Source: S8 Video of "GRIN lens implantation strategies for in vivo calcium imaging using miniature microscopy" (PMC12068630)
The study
A surgical protocol paper. The authors describe how to implant GRIN lenses (thin glass rods that relay an image from deep tissue) into different regions of the mouse brain, so that a miniature one-photon microscope carried on the head can film neurons while the animal behaves freely.

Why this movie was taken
It is the raw example recording for the two-lens surgery, with one lens in the medial prefrontal cortex of each hemisphere. Virus was injected on both sides (target: prelimbic cortex) to express a fluorescent calcium indicator (GCaMP type, brighter when calcium rises; exact virus not given in the main text). Both lenses, each 1 mm in diameter and 4 mm long, are filmed together with the large-field MiniXL microscope. The image is greyscale and unprocessed; the two round discs are the two lens views. Which disc is the left hemisphere is not stated. Mice were 6 to 8 weeks old at surgery. Frame interval and scale bar are not given.

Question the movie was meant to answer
What can be seen of calcium signals through each of the two lenses when both are filmed at once, and how do the two views compare?

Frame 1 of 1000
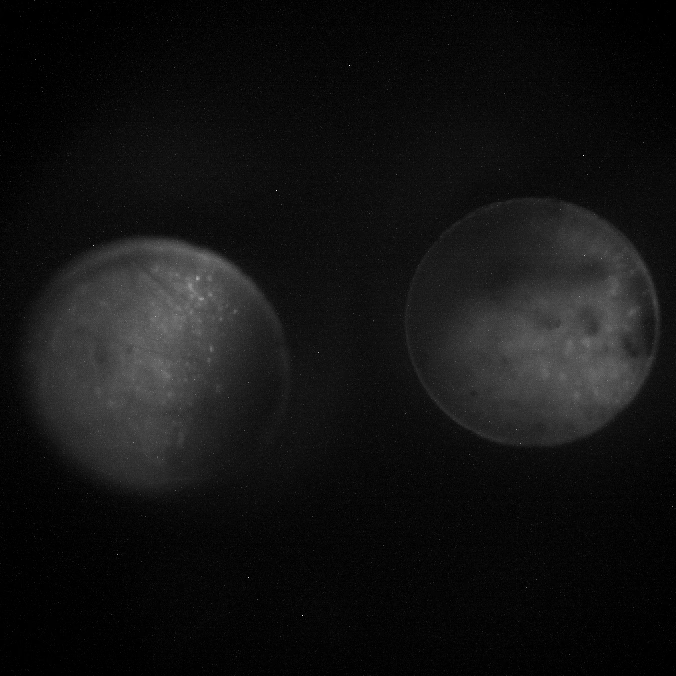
The prelimbic cortex of both hemispheres is being sampled at once, each side through its own lens, in a mouse whose infected neurons carry a GCaMP-type indicator. When such a neuron fires, voltage-gated channels admit calcium, the indicator binds it and brightens, then dims over a fraction of a second to seconds as pumps and buffers clear the calcium. Known prefrontal circuitry includes pyramidal cells restrained by local interneurons and linked across the midline through the corpus callosum, so the two sides could be active together or separately; the recording can test this only as far as cells resolve on both.

At this instant, both sides express indicator, but unevenly. In the close-up lens, a cluster of small, crisp somata lies near one margin, with scattered cells along the border of a dim sector. The other lens shows fewer, larger, blurrier somata among dark patches and bands, probably blood vessels absorbing light. The diffuse glow in both is probably out-of-focus cells and neuropil, which one-photon excitation also lights up. The dim sectors could reflect poor viral spread, tissue lying out of focus or overlying blood. One frame cannot separate a firing neuron from one with high expression or resting calcium; that needs change over time.

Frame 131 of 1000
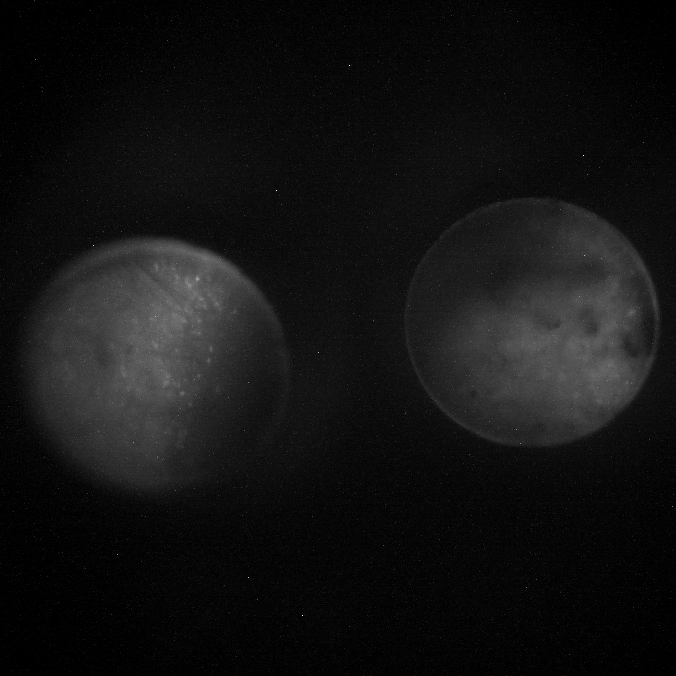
Both prefrontal sides change cell by cell over this interval, as expected if separate neurons gain and lose calcium. In the close-up lens, several somata along the border of the dim sector become distinct, while about as many fade, most clearly at the cluster's outer edge. The cluster cell nearest the lens rim stays bright, so active cells are probably being exchanged within a local population rather than the whole field rising or falling.

In the other lens, the large blurry somata below the dark patches lose about half their contrast, mostly in the second half, while one near the outer margin persists and even strengthens slightly. The surrounding glow hardly changes, which makes bleaching an unlikely cause, and the dark patches and lens rim stay sharp, so calcium has probably fallen as these cells fired less. In the close-up lens the thin vessels also keep their contrast and the tissue moves by only about 2 µm, so movement explains little of the exchange there. The blurry cells' decline is thus a local event, with no sign of shared bilateral activation.

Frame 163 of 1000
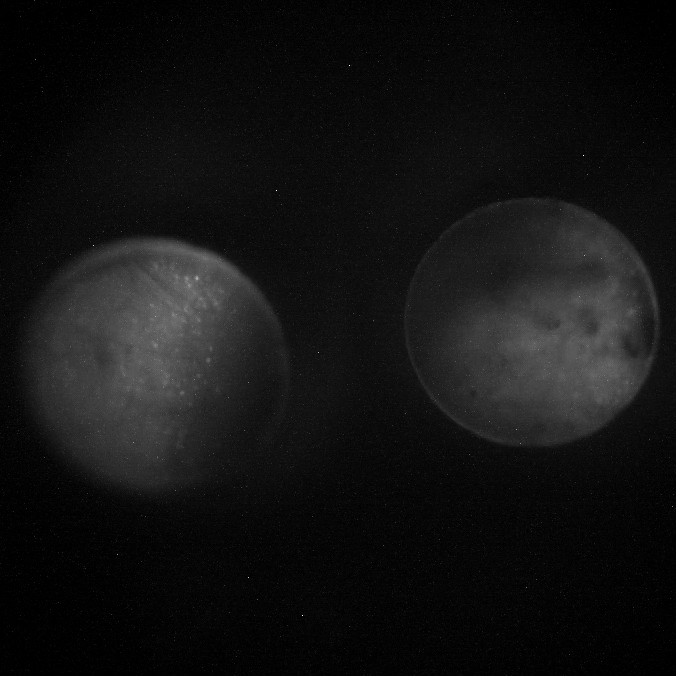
Activity in both prefrontal populations changes only in single cells over this interval, with no synchronous burst across a field. In the close-up lens, a soma right beside the cluster's brightest cell lights up clearly, and a few others near the vessels stand out better. Several somata farther along the border of the dim sector gradually lose contrast, while close neighbours there persist or brighten. This uneven pattern fits calcium entering some neurons and falling in others as their firing slows. The thin dark vessels keep their place and contrast, so movement is an unlikely cause.

Through the other lens, the large somata that faded earlier do not clearly return, and only small changes appear in cells near the outer margin. The stored images barely refresh from one frame to the next in this stretch, so brief events could have been lost, and the stillness is weak evidence that the neurons were quiet.

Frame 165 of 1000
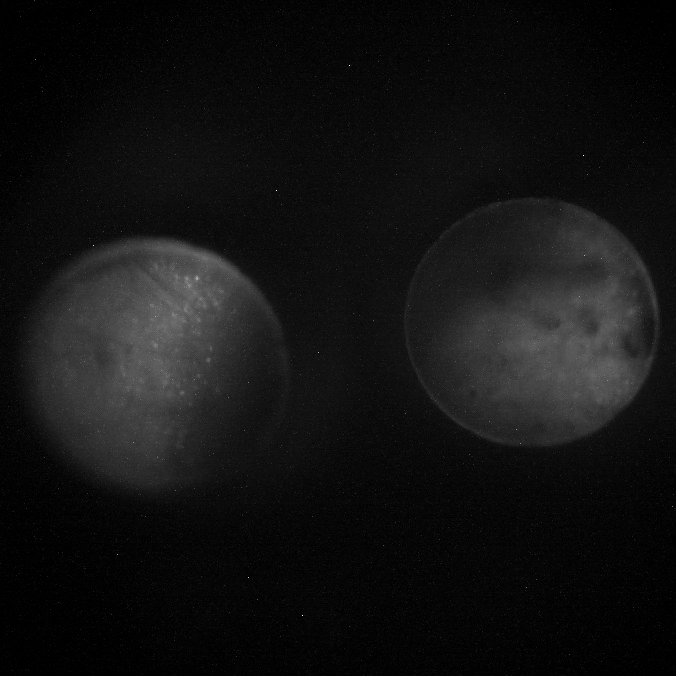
Neither prefrontal population shows a resolvable change in activity over these two frames. In the close-up lens, the same somata stay visible in the marginal cluster and along the border of the dim sector, with no cell clearly switching on or off. Through the other lens, the blurry cells near the outer margin and the surrounding glow also keep their pattern. The frame interval is not given, but two frames are probably short compared with the decay of a GCaMP-type signal, so cells that had fired recently would still be bright and look the same as cells with high resting fluorescence.

Both lenses darken together by about one grey level in a single step, the dim sectors included. A drop that spares no region and changes no cell's contrast comes from illumination or encoding, not from calcium. The vessels keep their contrast and position, so no tissue movement is detectable either.

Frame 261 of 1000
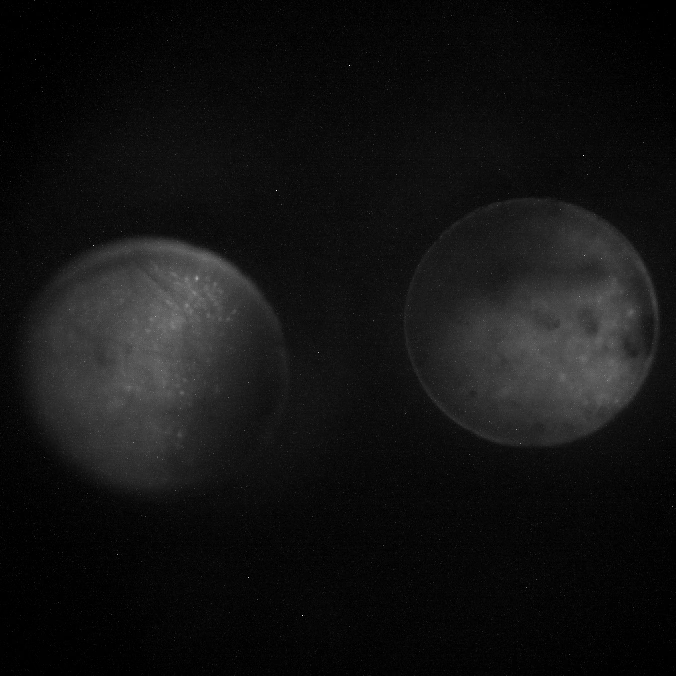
Both prefrontal populations exchange active cells over this interval. In the close-up lens, several somata along the border of the dim sector gradually sink into the surrounding glow, while the brightest cell of the marginal cluster and a small group farther along the border persist. Somata beside the vessels and at the cluster's edge toward the dim sector become distinct, the edge cells mostly late. About as many cells fade as appear, which fits firing slowing in some neurons as others start. The vessels hold their contrast and the tissue shifts by only 1 to 2 µm, so refocusing cannot account for much of it.

Through the other lens, one of the large somata that had faded below the dark patches brightens again by about midway and stays bright, and a few other cells emerge near it and toward the outer margin. Its faded neighbours do not return but dim further. One cell recovering while adjacent ones decline points to renewed calcium entry in that neuron, since a focus change would have affected them together. Neither side shows a shared burst.

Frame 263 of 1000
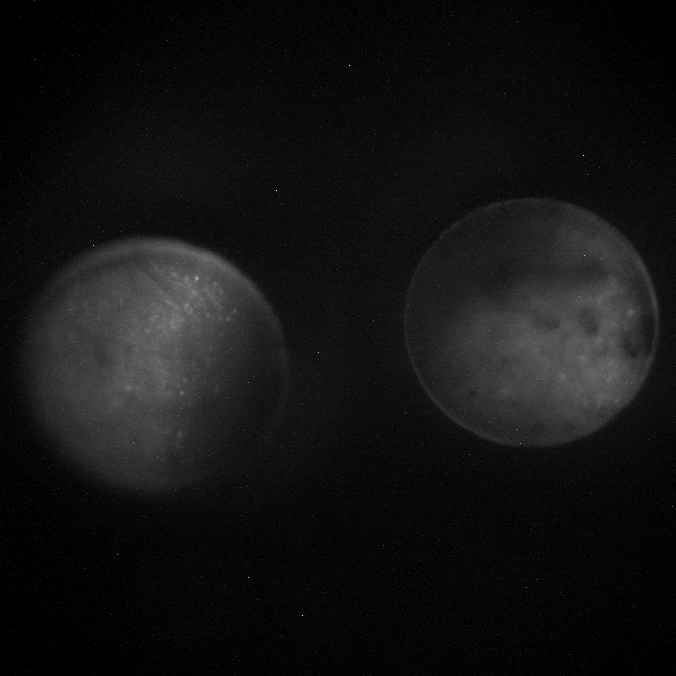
Neither prefrontal population changes its activity detectably over these two frames. In the close-up lens, the brightest soma of the marginal cluster, the cells that recently became distinct at its edge and the small group farther along the border all remain visible. Through the other lens, the soma that recovered below the dark patches and those near the outer margin also persist. Their persistence shows that these gains were not single-frame flicker, but it cannot separate slowly falling calcium from continued firing or high resting fluorescence.

The thin dark vessels beside the cluster keep their contrast and position, so the brain makes no detectable movement beneath the lens here. A slight brightening runs through both lenses and the space between them, and is therefore a change of illumination or encoding rather than shared neuropil activity.

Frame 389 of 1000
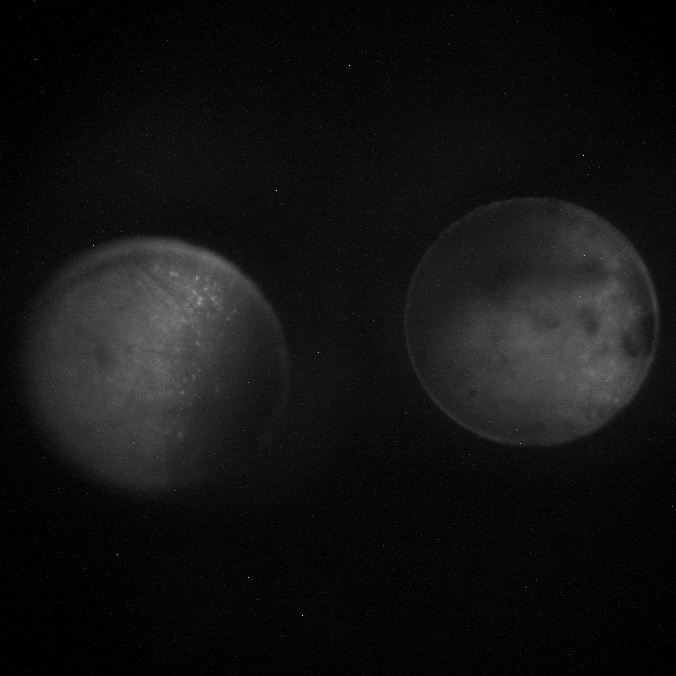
Active neurons again appear to be exchanged within both prefrontal populations. In the close-up lens's marginal cluster, inner somata brighten and come to rival the formerly brightest cell, while several at its edge toward the dim sector fade. Some, including the edge cells seen earlier and one nearer the lens rim, brighten to a peak around midway and then dim, so they pass through a whole rise and fall. Neighbours changing in opposite directions fit calcium entering some neurons while it falls in others. Farther along the border, a string of somata emerges mainly in the second half, and one cell beyond them fades midway and returns.

Through the other lens, the soma that had recovered below the dark patches dims again, mostly in the first half, and the bright one near the outer margin weakens gradually. Other somata between the patches and the margin brighten over the same period, so this side does not lose cells overall.

The dark vessels keep the same pattern on both sides, which makes a shared shift of focus an unlikely source of these mixed changes. They are best read as individual neurons, with no hemispheric alternation.

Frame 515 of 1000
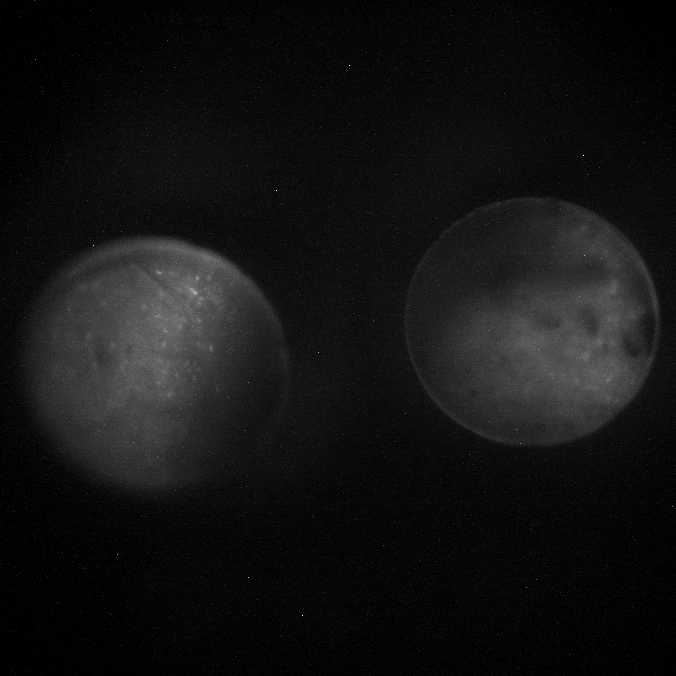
Both prefrontal populations gain visible cells on balance over this interval. In the close-up lens, one inner soma of the marginal cluster brightens late to dominate it, and another beside the vessels near the lens rim rises strongly, while several outer neighbours fade. An isolated soma beside the dim sector, bright at the start of the recording and faint since, rises by about midway and persists, so the same neuron has probably begun a second active period. The cells farthest along the border fade. Compact and blurrier somata also emerge within the previously uniform glow, some only late.

The vessels keep their pattern and the tissue hardly moves, although the broad dark spot gains contrast. These cells also rise at different times, so separate neurons raising their calcium explains their appearance better than a new layer coming into focus; the blurriest may simply lie deeper.

Through the other lens, somata below the dark patches and toward the outer margin become distinct, but they are mostly different cells from those that faded near the start. The simultaneous net gains are modest and spread over many frames, so they do not establish shared bilateral activity.

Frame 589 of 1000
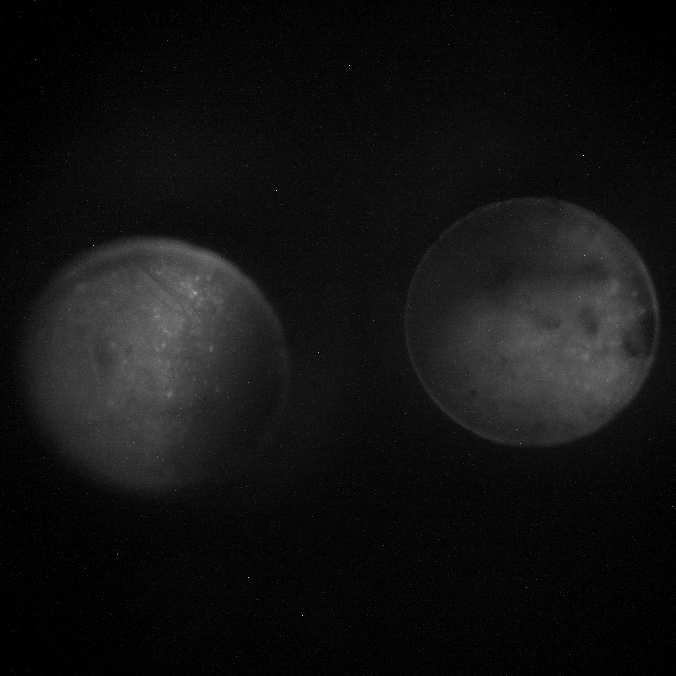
Neurons in the close-up lens again change independently. The soma that dominated the marginal cluster dims but remains among its brightest, consistent with calcium falling as its firing slows, and a neighbour just inside it brightens. Far along the border of the dim sector, a soma brightens by about midway and stays distinct, and a few somata between it and the cluster also stand out more. The isolated cell that returned in the last interval persists, so it is either still firing or clearing calcium slowly.

Of the scattered somata in the open glow, some fade while others hold or strengthen, and the broad dark spot stays equally well defined. This mixed outcome fits separate neurons rather than a reversal of depth.

Through the other lens, some somata below the dark patches sink into the glow while one persists, and two small cells near the outer margin brighten clearly. The dark patches stay well defined, so lower calcium in some cells and renewed entry in others is the likelier explanation. No shared bilateral burst is visible.

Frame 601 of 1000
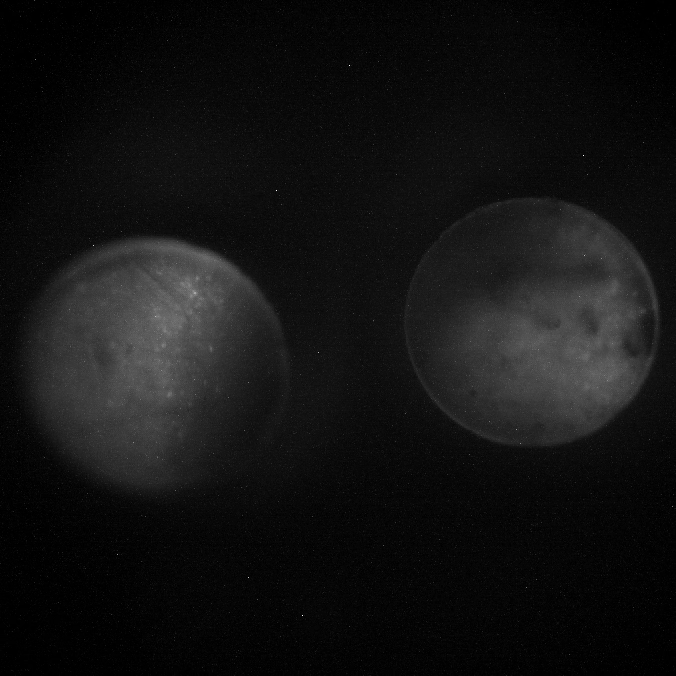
Neither prefrontal population shows a clear new burst over these twelve frames. In the close-up lens, the marginal cluster keeps its brightest soma, so that neuron is either still firing or holding high resting fluorescence. The isolated cell beside the dim sector and the bright one far along its border both persist but end slightly weaker, which could reflect calcium starting to fall. Lower along the border, a cell that had been bright earlier begins to brighten again. The vessels and broad dark spot keep their place and contrast, so this small gain is probably the start of a rise in that neuron's calcium rather than a change of focus.

Through the other lens, one soma below the dark patches and one small cell near the outer margin weaken slightly, and the rest remain. Nothing here indicates coordinated firing across the hemispheres.

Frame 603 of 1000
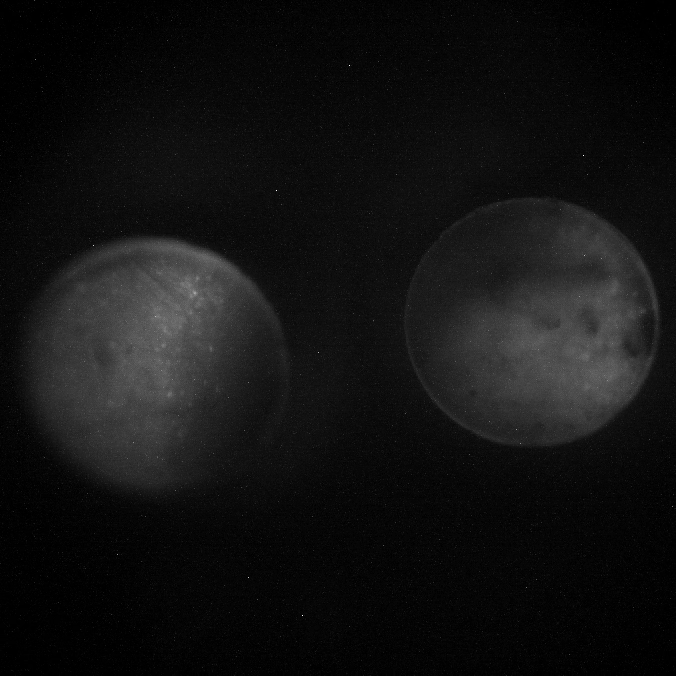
Neither prefrontal population changes its activity detectably over these two frames. In the close-up lens, the brightest soma of the marginal cluster, the isolated cell beside the dim sector and the bright cell far along its border all persist, so the slight weakening of the latter two in the last interval has not become a clear decay over so short a time. They could be clearing calcium slowly, still firing or simply holding high resting fluorescence. Through the other lens, the blurry somata below the dark patches and near the outer margin also keep their pattern.

The glow drops by about 2% in the close-up lens, and the other lens and the space between them dim in the same step. Since no cell or vessel changes its contrast, this is a change of illumination or encoding, neither neural activity nor tissue movement. The vessels and the broad dark spot stay in place.

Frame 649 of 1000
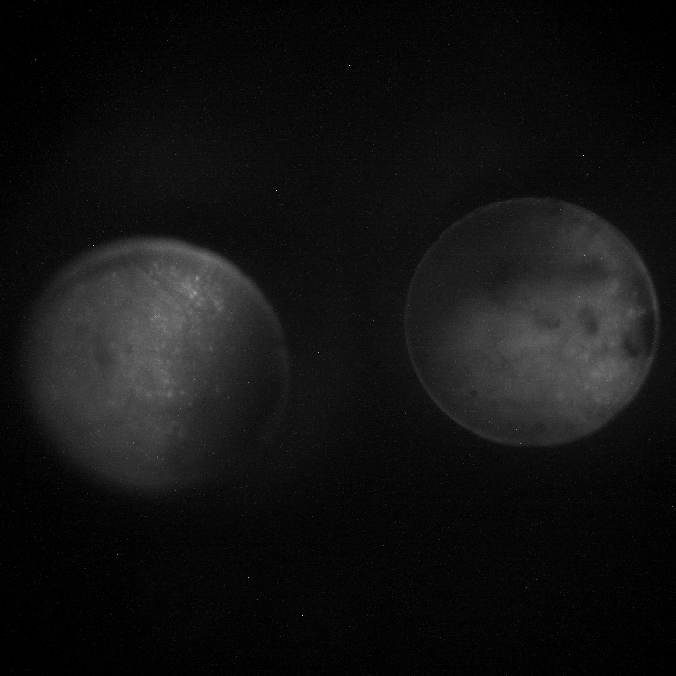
Neurons in the close-up lens again change individually rather than as a group. The isolated cell beside the dim sector loses about half its contrast, another soma in the open glow fades at a similar pace, and the bright soma far along the border loses its dominance, so all are probably firing less as calcium falls. Beside the latter, neighbours become distinct around midway and persist, forming a short row of somata and probably reflecting new calcium entry. In the marginal cluster, the brightest inner soma remains but stands out less, as cells at its edge toward the dim sector become clearer, mostly late.

The thin vessels near the cluster do not sharpen as its edge cells gain, so refocusing is an unlikely reason for their appearance. Adjacent border cells changing in opposite directions also favour calcium.

Through the other lens, somata between the dark patches and the outer margin become modestly more distinct while one small marginal cell dims, again a local exchange. Neither side shows a synchronous burst.

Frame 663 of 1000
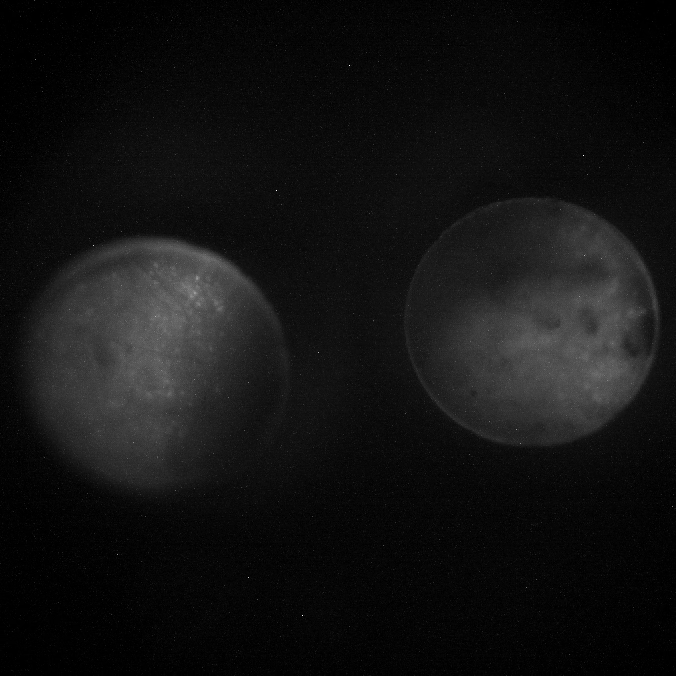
Activity in the close-up lens's population shifts modestly toward the marginal cluster. Somata at the cluster's edge toward the dim sector, which had begun to emerge in the last interval, become more distinct, and so do the cell nearest the lens rim and one close to the inner soma. Meanwhile, in the short row far along the border, the member nearest the dim sector loses contrast and the bright one weakens slightly, while the newest neighbour holds, and a faint cell beyond them dims a little. Calcium is probably entering some cluster neurons while it falls in part of the row.

The vessels neither sharpen nor shift, and the members of the row do not change together, so a tilt favouring focus at the cluster is a poor explanation.

Through the other lens, the blurry somata below the dark patches and near the outer margin largely keep their pattern, so there is no matching response across the midline.

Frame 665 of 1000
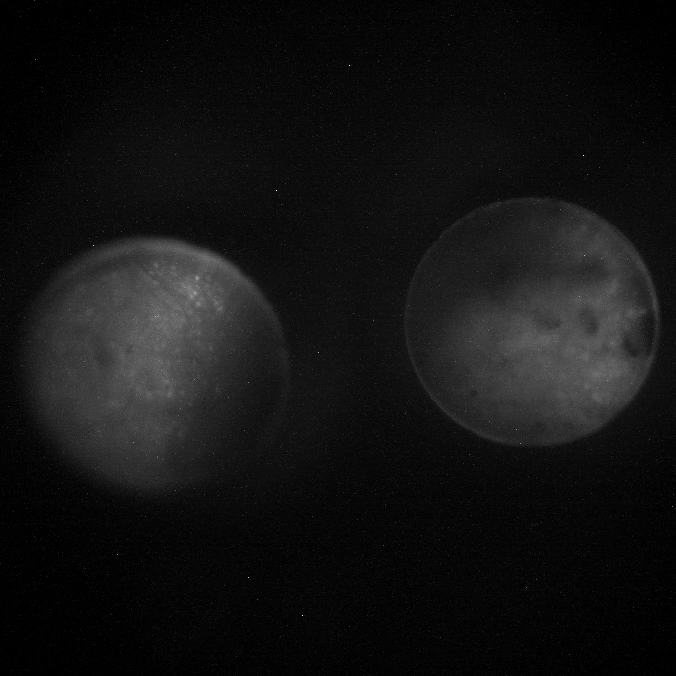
Neither prefrontal population changes its activity detectably over these two frames. In the close-up lens, the marginal cluster keeps its near-equal bright somata, including those that had emerged at its edge toward the dim sector, so their gain was not single-frame flicker. The weakened row far along the border also persists without fading further. These cells may still be firing, clearing calcium too slowly to show here, or holding high resting fluorescence. Through the other lens, the blurry somata near the outer margin and below the dark patches keep their pattern.

The close-up field brightens by about 2% in a single step without any cell or vessel gaining contrast, so this is a change of illumination or encoding, not a calcium signal. The tissue itself does not shift measurably.

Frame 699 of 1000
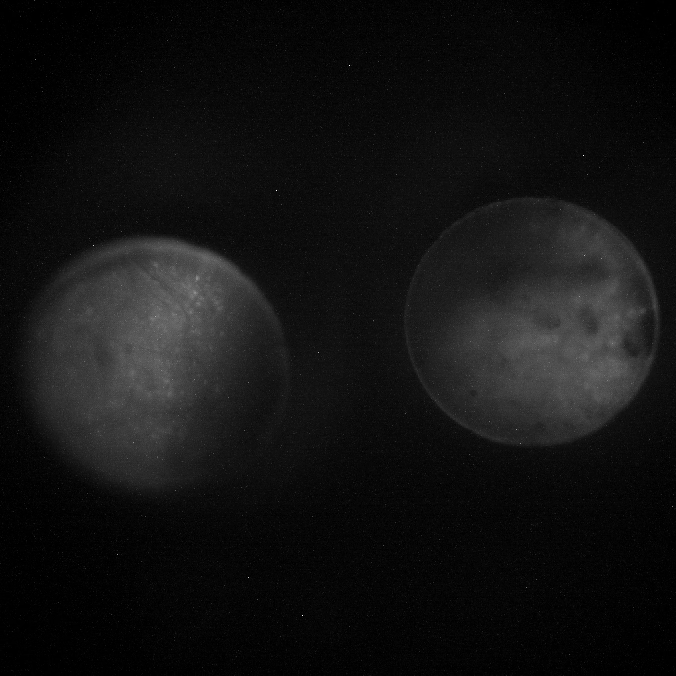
Part of the marginal cluster in the close-up lens quiets over this interval. The edge somata that had recently risen toward the dim sector dim gradually, while the cell nearest the lens rim and the inner soma hold most of their brightness. Next to the vessels, another soma starts to brighten. The row far along the border loses some contrast, mostly late. Calcium is probably falling in the edge cells and the row as firing slows, although the persistent cells could simply have high resting fluorescence.

The thin vessels beside the cluster become slightly clearer as its edge cells dim. Defocus would have blurred both, so this supports a real calcium change in those neurons; vessels and somata may lie at different depths, however.

Through the other lens, a few somata around the dark patches and toward the outer margin become modestly more distinct. The small dark spots there keep their sharpness, so renewed firing is more plausible than refocusing. The differing trends remain too weak to show that the hemispheres act independently.

